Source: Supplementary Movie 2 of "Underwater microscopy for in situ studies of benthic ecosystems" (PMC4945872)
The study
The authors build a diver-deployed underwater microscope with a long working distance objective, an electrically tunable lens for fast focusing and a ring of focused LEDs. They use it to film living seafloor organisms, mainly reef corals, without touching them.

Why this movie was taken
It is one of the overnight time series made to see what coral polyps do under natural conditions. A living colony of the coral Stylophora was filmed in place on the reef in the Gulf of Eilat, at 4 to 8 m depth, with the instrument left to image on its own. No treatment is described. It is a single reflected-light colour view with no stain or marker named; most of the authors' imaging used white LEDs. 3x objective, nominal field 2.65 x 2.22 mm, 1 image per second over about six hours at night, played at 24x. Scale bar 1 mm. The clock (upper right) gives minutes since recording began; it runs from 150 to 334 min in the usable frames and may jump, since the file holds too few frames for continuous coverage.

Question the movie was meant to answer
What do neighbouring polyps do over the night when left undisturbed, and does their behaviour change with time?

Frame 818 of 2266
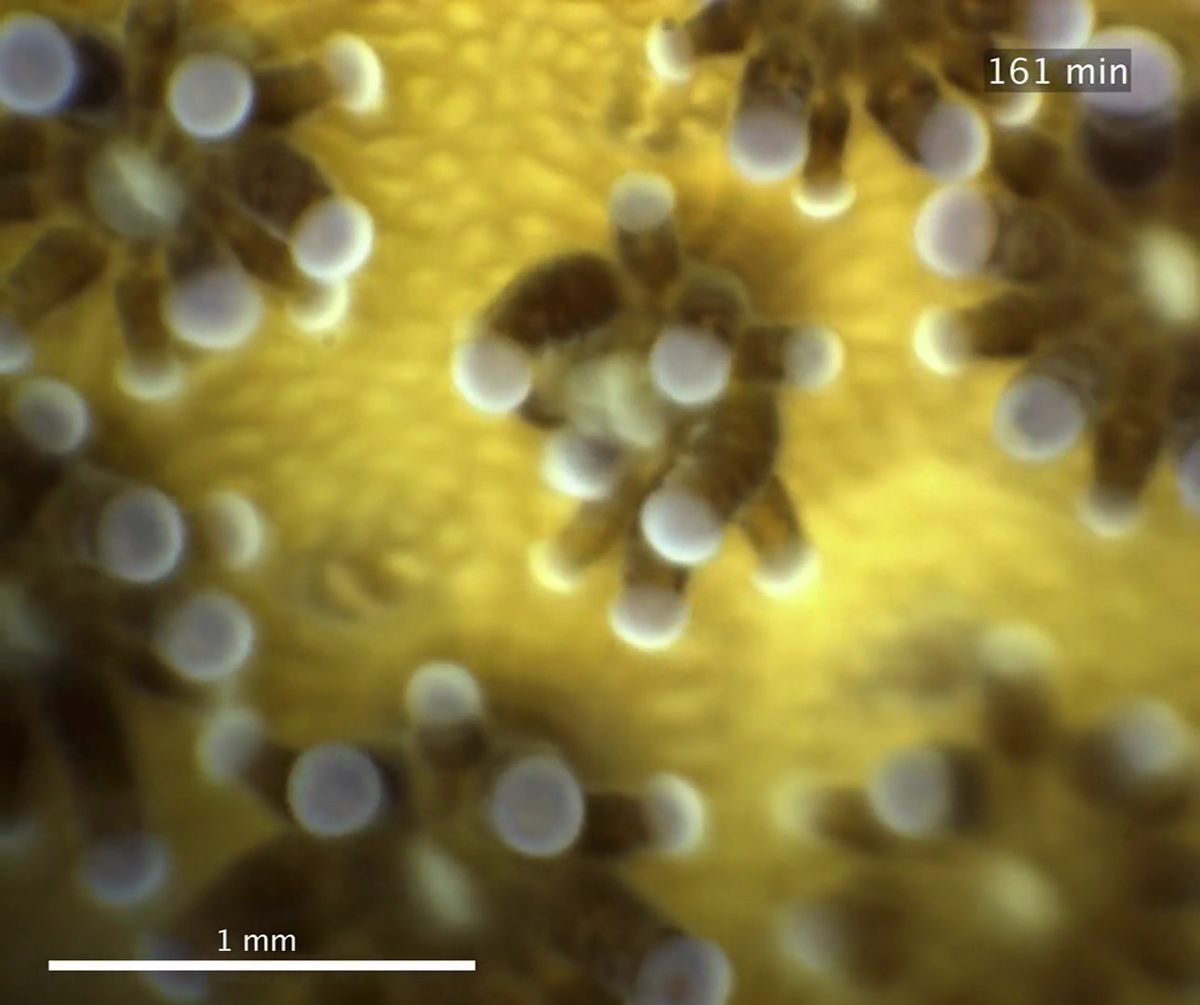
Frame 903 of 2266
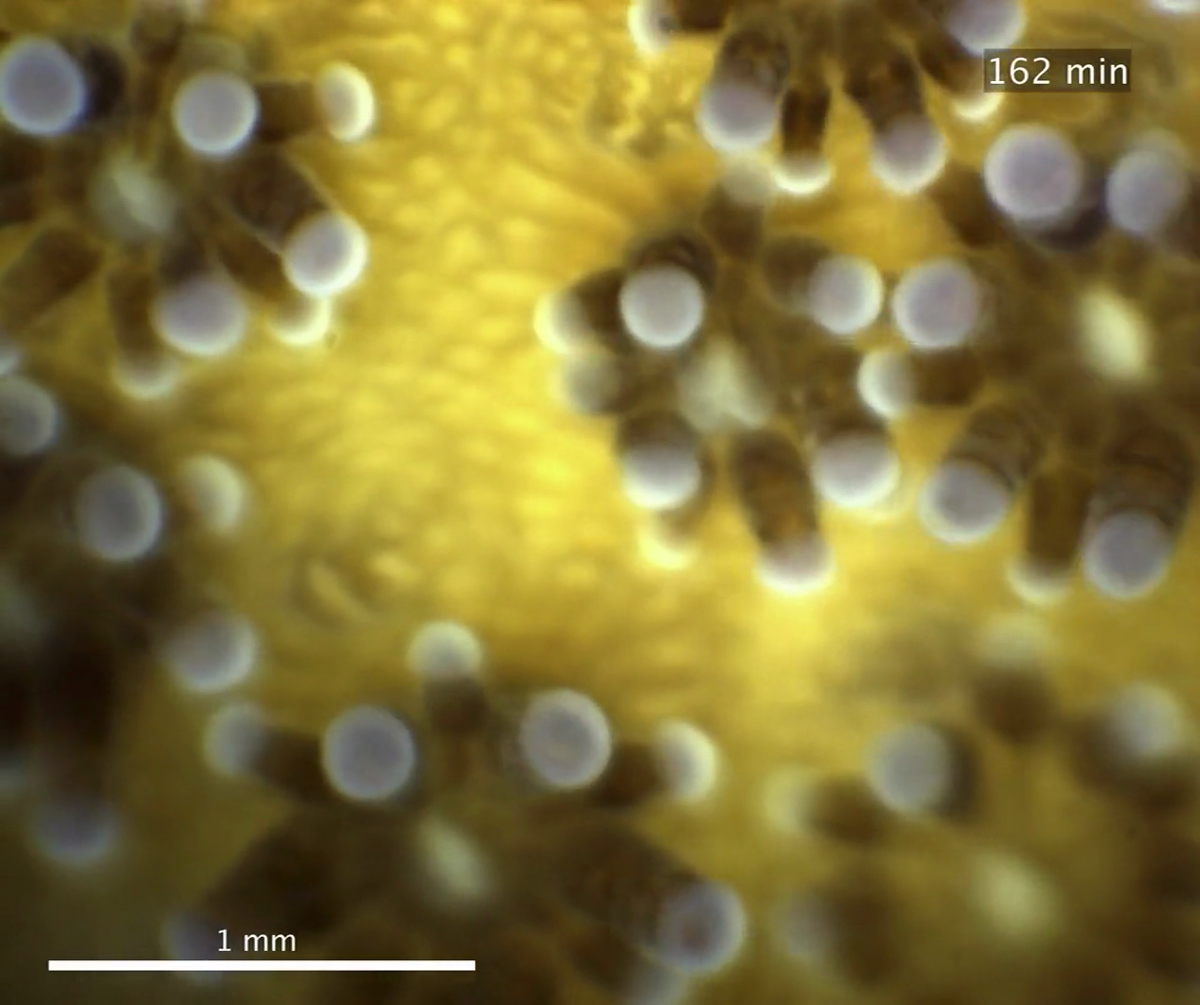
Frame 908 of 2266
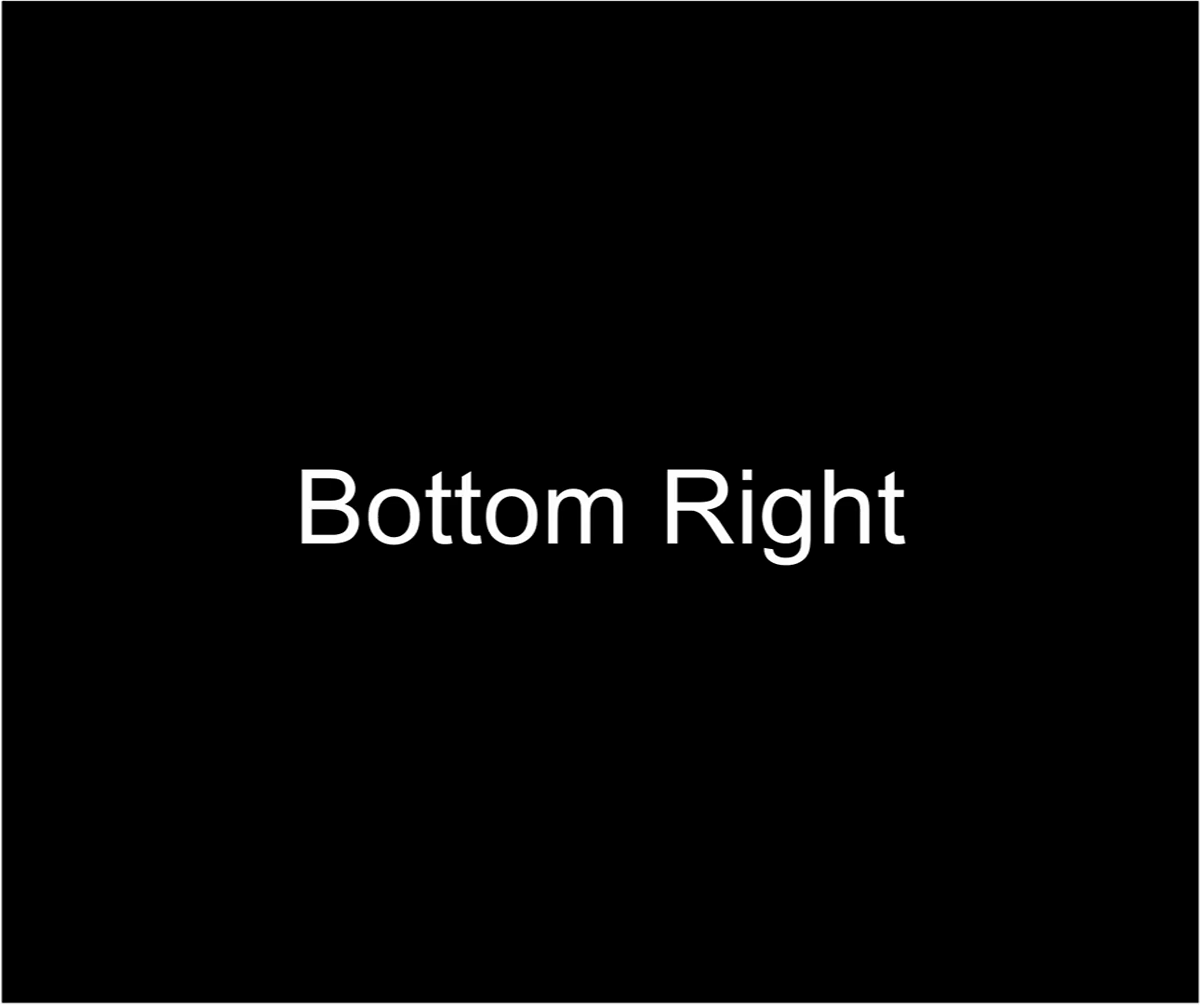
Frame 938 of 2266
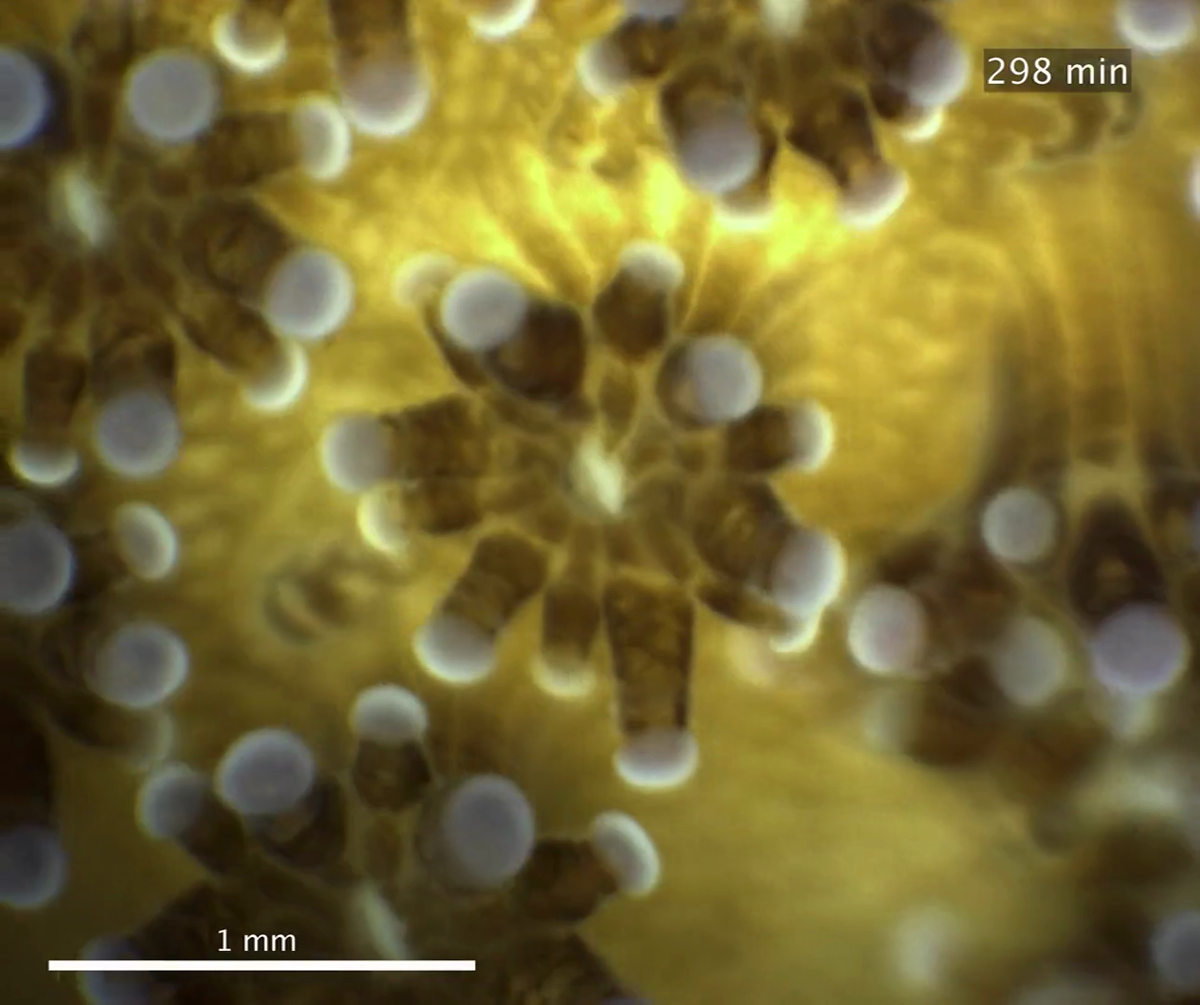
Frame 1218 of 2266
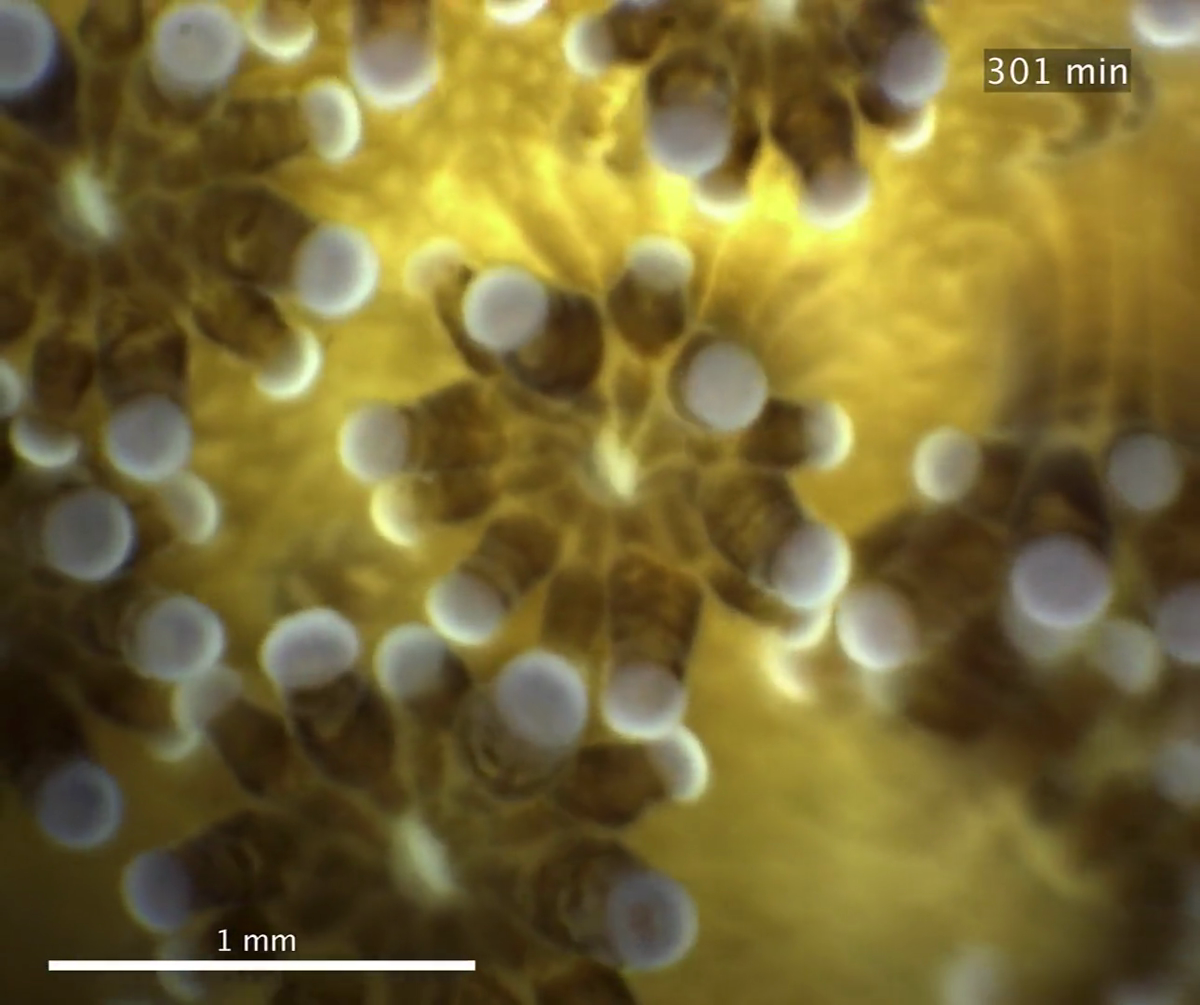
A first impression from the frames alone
Mouth regions look broad, pale and apparently everted after several embraces, then shrink to slits within minutes. Seen: after separation the mouths show a broad translucent area with an irregular bright core (frames 670-903, 1307-1323 and 1562-1693), while the lower polyp keeps a slit. The upper-left mouth is a slit by 161 min, and the central and right-hand mouths are slits by 327 min. The swelling therefore follows participation rather than a colony-wide state. Inference: the lips or upper pharynx evert, or mucus or food is held at the mouth, so the bout includes an oral action. Gamete or mucus release is a less likely alternative, since nothing is seen leaving.

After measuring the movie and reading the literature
Coral mouths stay swollen after polyps "kiss"
When neighbouring coral polyps part after a night-time embrace, their mouths are swollen and pale and shrink over the next minutes, but one polyp did the same with no embracing partner in view, so this may be ordinary mouth use rather than something special to the embrace.

First, the limits. The cause of the swelling could not be tested: that needs higher magnification or a stain. No other movie can repeat it. And the test that the claim most needs, mouths of polyps without embraces, came out partly against it.

At night, neighbouring Stylophora polyps lean together and interlace tentacles. The first reader noticed broad, pale mouths when they part. This is seen in 4 of 4 measurable polyp-bouts, from three polyps, two bouts and one colony; a third bout supports it by eye only. Each polyp's mouth is larger than its own resting slit at all three colour thresholds tried: 2.4 to 4 fold after the first bout, 1.3 to 1.9 fold after the third. The mouths then shrink in place. After the third bout the central mouth goes from 0.026 to 0.020 mm2 in about 70 s and to 0.016 in the next clip. Two bulging mouth masses facing each other are directly visible in one of three bouts.

Several measurements cut against a neat story. The lower polyp, meant as a control, drifts between 0.019 and 0.036 mm2, overlapping the swollen right mouth; only its slit shape tells it apart (roundness 0.59 against 0.87). The central mouth becomes larger but only slightly rounder. The upper-left mouth had not recovered by 162 min, contrary to the first reader. Blurring and same-pose comparisons argue that focus and tilt are not the whole answer.

The link to partnership is weakened. At 331 min the right polyp, with no embracing partner in view, folds its tentacles inward and shows a broad pale mouth beside a bent tentacle tip, then a compact one within about 80 s. Conversely, in the one tentacle-only contact the central mouth stays a slit. The likeliest reading is that the lips swell or evert whenever the mouth is being used, as in feeding, with or without a partner. Food or mucus held at the lips is the main rival.

The source paper already calls this movie 'polyp kissing' and says that polyps connect their gastrovascular openings, often after possible prey capture. The oral action is its claim. The text read, Figures 3 and 4 and the supplement do not show or measure swollen mouths after parting, and searches found no such measurement. What is left as new is small: in this colony, mouth swelling outlasts the embrace by one to several minutes, and it is not exclusive to it.

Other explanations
1. Food or mucus held at the lips, about 25%. For: central's irregular core; the paper's note that kissing often followed possible plankton capture. Against: smooth discs with a slit in right and upper-left look like tissue, and nothing is seen to detach. The deciding test (magnification, stain or sampling) cannot be run on this movie.
2. Tilt, focus or lighting alone, about 5%. Against: same-pose in-focus pairs for central (1389 v 1625) and right (1405 v 1657), and three thresholds. For: the lower polyp's area drifts about 1.6-fold without a visible disc, so part of any size change may be optical or baseline drift.
3. Colony-wide state, about 2%. Bottom-right (0.019-0.021) and lower (0.019) stayed small during the bout 3 swelling; central stayed a slit while right widened at 331 min.
4. Release of gametes, larvae or waste, about 2%: nothing seen leaving.
5. Everted digestive filaments, about 1%: none resolved; Movies 3 and 4 show how plain they are.

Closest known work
Nearest: PMC4945872 (opened: passages, Figs 3 and 4, supplement), same movie; reports that mouths connect. Left as new: the mouths remain enlarged after parting and shrink over minutes, measured in 3 polyps, and the same enlargement in a polyp without an embracing partner in view.
PMC6488191 (opened at mouth passages): mushroom corals ingest sea slugs, with the mouth closing over or beneath prey; a feeding mouth action in other taxa, no pairs.
PMC4753443 (opened at mouth/polyp passages): Stylophora fed Artemia, hydrogen peroxide measured; no mouth shape.
Searches covered only titles and abstracts of open papers; older coral-feeding literature was not tested. That feeding corals open and protrude their mouths is stated as general knowledge.

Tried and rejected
Defocus (blur test), single-threshold artefact (three thresholds), tilt (same-pose pairs) and colony-wide widening do not explain the within-polyp change. Exclusive link to partner bouts: came out against (right polyp at 331 min). Lower polyp as a clean area control: failed, because its area drifts and overlaps swollen values of the right polyp; only its slit shape separates it. Full recovery of upper-left by 161 min: rejected. Areas merged with tips or bright tissue were discarded (central 669-817, 1277, 1593; right 417, 1309-1373, 1593, 1977-2033; upper-left 637, 669, 1053; lower 253; bottom-right 1309-1321). The pale knob at frame 1793 may be a tentacle tip and is not used. Prey before the right polyp's contraction: inconclusive.

